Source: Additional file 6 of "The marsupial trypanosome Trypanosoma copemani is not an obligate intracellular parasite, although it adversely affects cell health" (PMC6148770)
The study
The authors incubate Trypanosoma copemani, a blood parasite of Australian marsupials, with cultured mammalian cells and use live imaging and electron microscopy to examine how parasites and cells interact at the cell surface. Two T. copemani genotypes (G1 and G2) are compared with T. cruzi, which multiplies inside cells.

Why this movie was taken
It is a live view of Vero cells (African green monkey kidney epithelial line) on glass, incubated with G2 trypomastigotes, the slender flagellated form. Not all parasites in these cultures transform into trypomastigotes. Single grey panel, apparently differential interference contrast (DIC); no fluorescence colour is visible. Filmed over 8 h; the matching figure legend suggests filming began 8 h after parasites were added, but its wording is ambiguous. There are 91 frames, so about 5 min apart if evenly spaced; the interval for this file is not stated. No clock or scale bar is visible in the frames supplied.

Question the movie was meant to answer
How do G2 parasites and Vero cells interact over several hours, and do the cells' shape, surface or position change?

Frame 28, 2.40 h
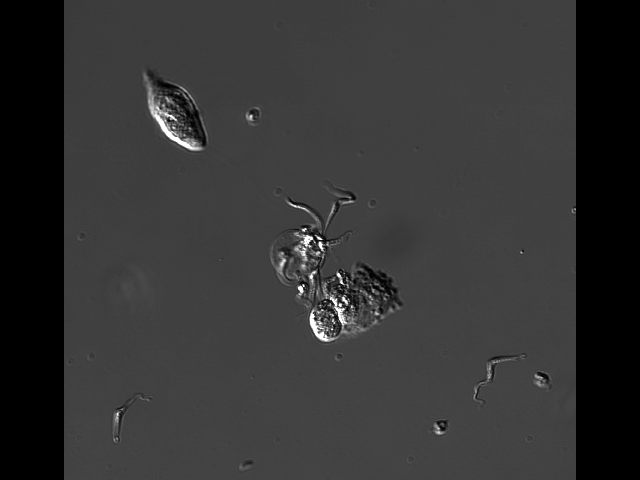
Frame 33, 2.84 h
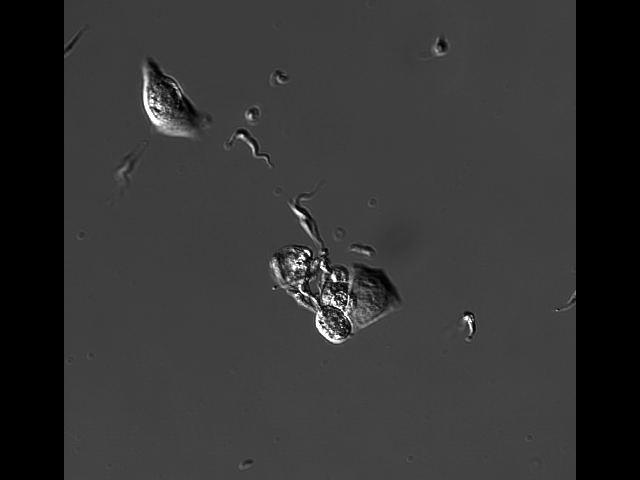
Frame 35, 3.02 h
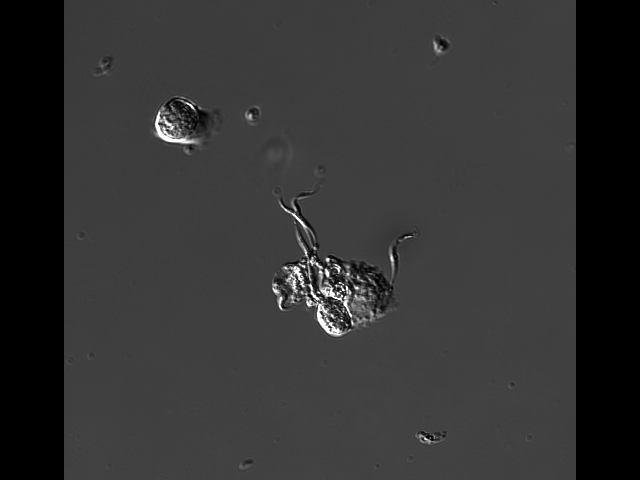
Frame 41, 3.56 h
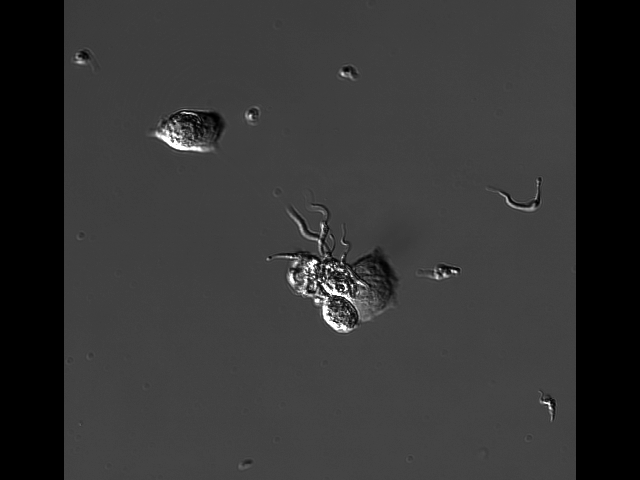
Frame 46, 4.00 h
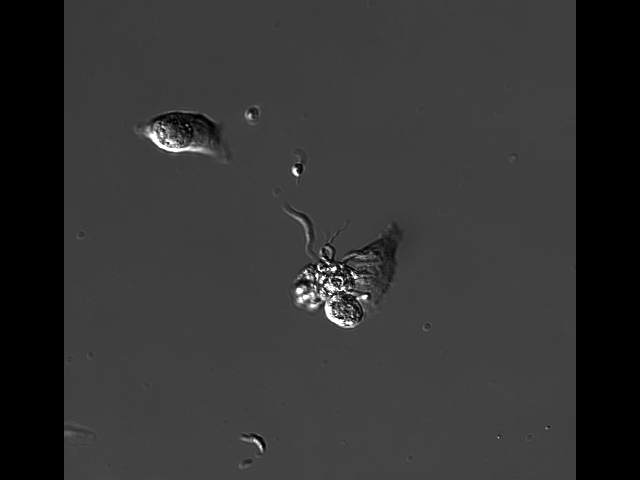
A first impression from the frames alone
One parasite may act as a mooring line between a damaged cell and the glass, and its release coincides with the cells' departure. Seen: from 2.22 h one slender parasite has one end in the cluster on the ballooned cell. Its outer end stays beside the same small round mark until 4.27 h, about 2 h, while its body repeatedly bends and straightens (straight at 3.64 h, bent at 4.00 h). The ballooned cell swung widely at 2.04-2.13 h and stays put during this period. By 4.36 h the parasite no longer spans the gap and the damaged mass is far away. Inference: this is probably the parasite whose posterior end was on the elongated cell's tip at 2.04-2.13 h and whose flagellar end then reached the arriving cell. It would then be attached at both ends, linking a cell to a fixed footprint. The notes record the fixed end but do not connect it to the end of the swinging or to the final release. Adhesion to the clump could also have held the mass.

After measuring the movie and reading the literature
Two parasites span from cell to fixed spots
In one film, two long parasites each keep one end near the same place for hours while the other end is at a damaged cell, but nothing in the film shows that they hold that cell in place.

What the claim most needs cannot be tested here: cutting the parasite, measuring contact with the glass, and timing its release against the cell's departure. What follows is one event in one film.

The reader saw a real thing and missed half of it. In 24 of 24 frames from 26 to 49 a slender parasite (A) stands with one end in the knot of parasites on a ballooned cell and the other near a small round mark. At frame 50 that place is empty and the damaged mass lies about 50 um away. The mark is not the parasite's end: it appears around frames 24-25 and remains to frame 91. A's visible end wanders over about 8 by 4 um, so it is held in a region rather than shown pinned at a point.

A has a partner. Parasite B keeps a thin tip at one place in 40 of 40 frames, though in about 8 its identity is unclear; its body swings about that place. Its other end is first at the elongated cell, then in the same cluster as A. Static debris persists as long, but B's tip tapers and vanishes when the body lets go. A third parasite stays by one end near the clump later. Which end is which is inferred, as no kinetoplast is resolved.

The clock in Fig. 6 gives 10 min per frame, with a one-frame slip late on. A therefore stays about 3.8 h, and the critical gap is about 10 min.

Does A hold the cell? The evidence points both ways. For: the wide swing shrinks after A meets the mass, and A's disappearance coincides with departure. Against: the mass kept moving in frames 25-28 and again in 33-36; a thread and later cell contact tied it to the clump; losing B freed nothing visible; and part of the clump left with it. A's bend before departure was ordinary, showing neither slack nor tension. A long parasite with a free outer end projects from the departed mass; if that is A, the departing mass may simply have torn it away.

A may be stuck to residue of the retracted cell: mean images suggest a fibre, but the profile test failed.

The paper reports cell detachment and attachment by either end to cells; its Fig. 6e,f shows both spans without comment. T. carassii already is known to stick by its posterior end to cells and to glass. What is left is two parasites each joined to a cell and a fixed spot for hours: a modest new case. Mooring remains unproven.

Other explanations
1. Load-bearing mooring, as first proposed. For: 1 of 1 departure coincides with A's disappearance; the wide swing (about 50-96 px per frame, f22-25) shrinks after A meets the mass. Against: the mass moved on in f25-28 and f33-36; clump contacts coexist; loss of B changed nothing visible. Needed tests (cutting A, fast imaging of f49-50) cannot be run. About 15%.

2. A holds a remnant or retraction fibre of the elongated cell, not bare glass. For: the mark appears at f24-25 where the stretched tip had been; mean images show a faint line from the cell towards A's outer end in f28-49, not in f11-17. Against: a line-profile test did not separate it from a control line (0.5 grey level in both). Compatible with either view of load; about 40% for A. No cell is seen at B's point beforehand.

3. Different parasites occupying A's place in turn. Not excluded at 10 min per frame; about 15%.

4. Reverse cause: the departing mass tore A off. In f50 a long parasite with a free outer end projects from the mass, possibly A. As likely as release causing departure.

5. Artefact (splice, drift): not supported; the mark is stable and frame means are steady.

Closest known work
Nearest: PMC6759355 (opened), T. carassii attaches by its posterior end to blood cells, vessel wall and, in culture, flask or glass, flagellum free. Same: one-ended anchoring to cells and glass. Left as new: 2 parasites, in another species, each joined to a damaged cell and to a fixed spot at once, for about 2.3 and 3.8 h.
PMC11520290 (opened), Crithidia fasciculata attaches to plastic by its flagellar tip, with a much shortened flagellum and no host cell; resembles what is inferred for B.
PMC6148770 (source, opened): attachment to cells by either end, cell detachment; no span described.
PMC10919850 (search result only, not opened): T. congolense surface attachment.
None of the 6 searches (titles and abstracts only) returned a trypanosome linking a cell to the dish.

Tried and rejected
Thresholded occupancy was too coarse for the faint tip and missed B (longest run 6 frames); local SD replaced it, with about 8 of 200 random control points scoring 29-40 of 40. Persistence did not make B unique (48 of 3907 positions). Tracing A failed where A touched B (13 of 24 frames), so there is no length or tension trace. The fibre profile did not beat its control. The mass was located by eye, not segmented. My first reading, that the mass settled once it reached the clump and that A was slack at f49, was dropped: it moved 18-30 px per frame in f33-36, and A's bow at f49 is ordinary.

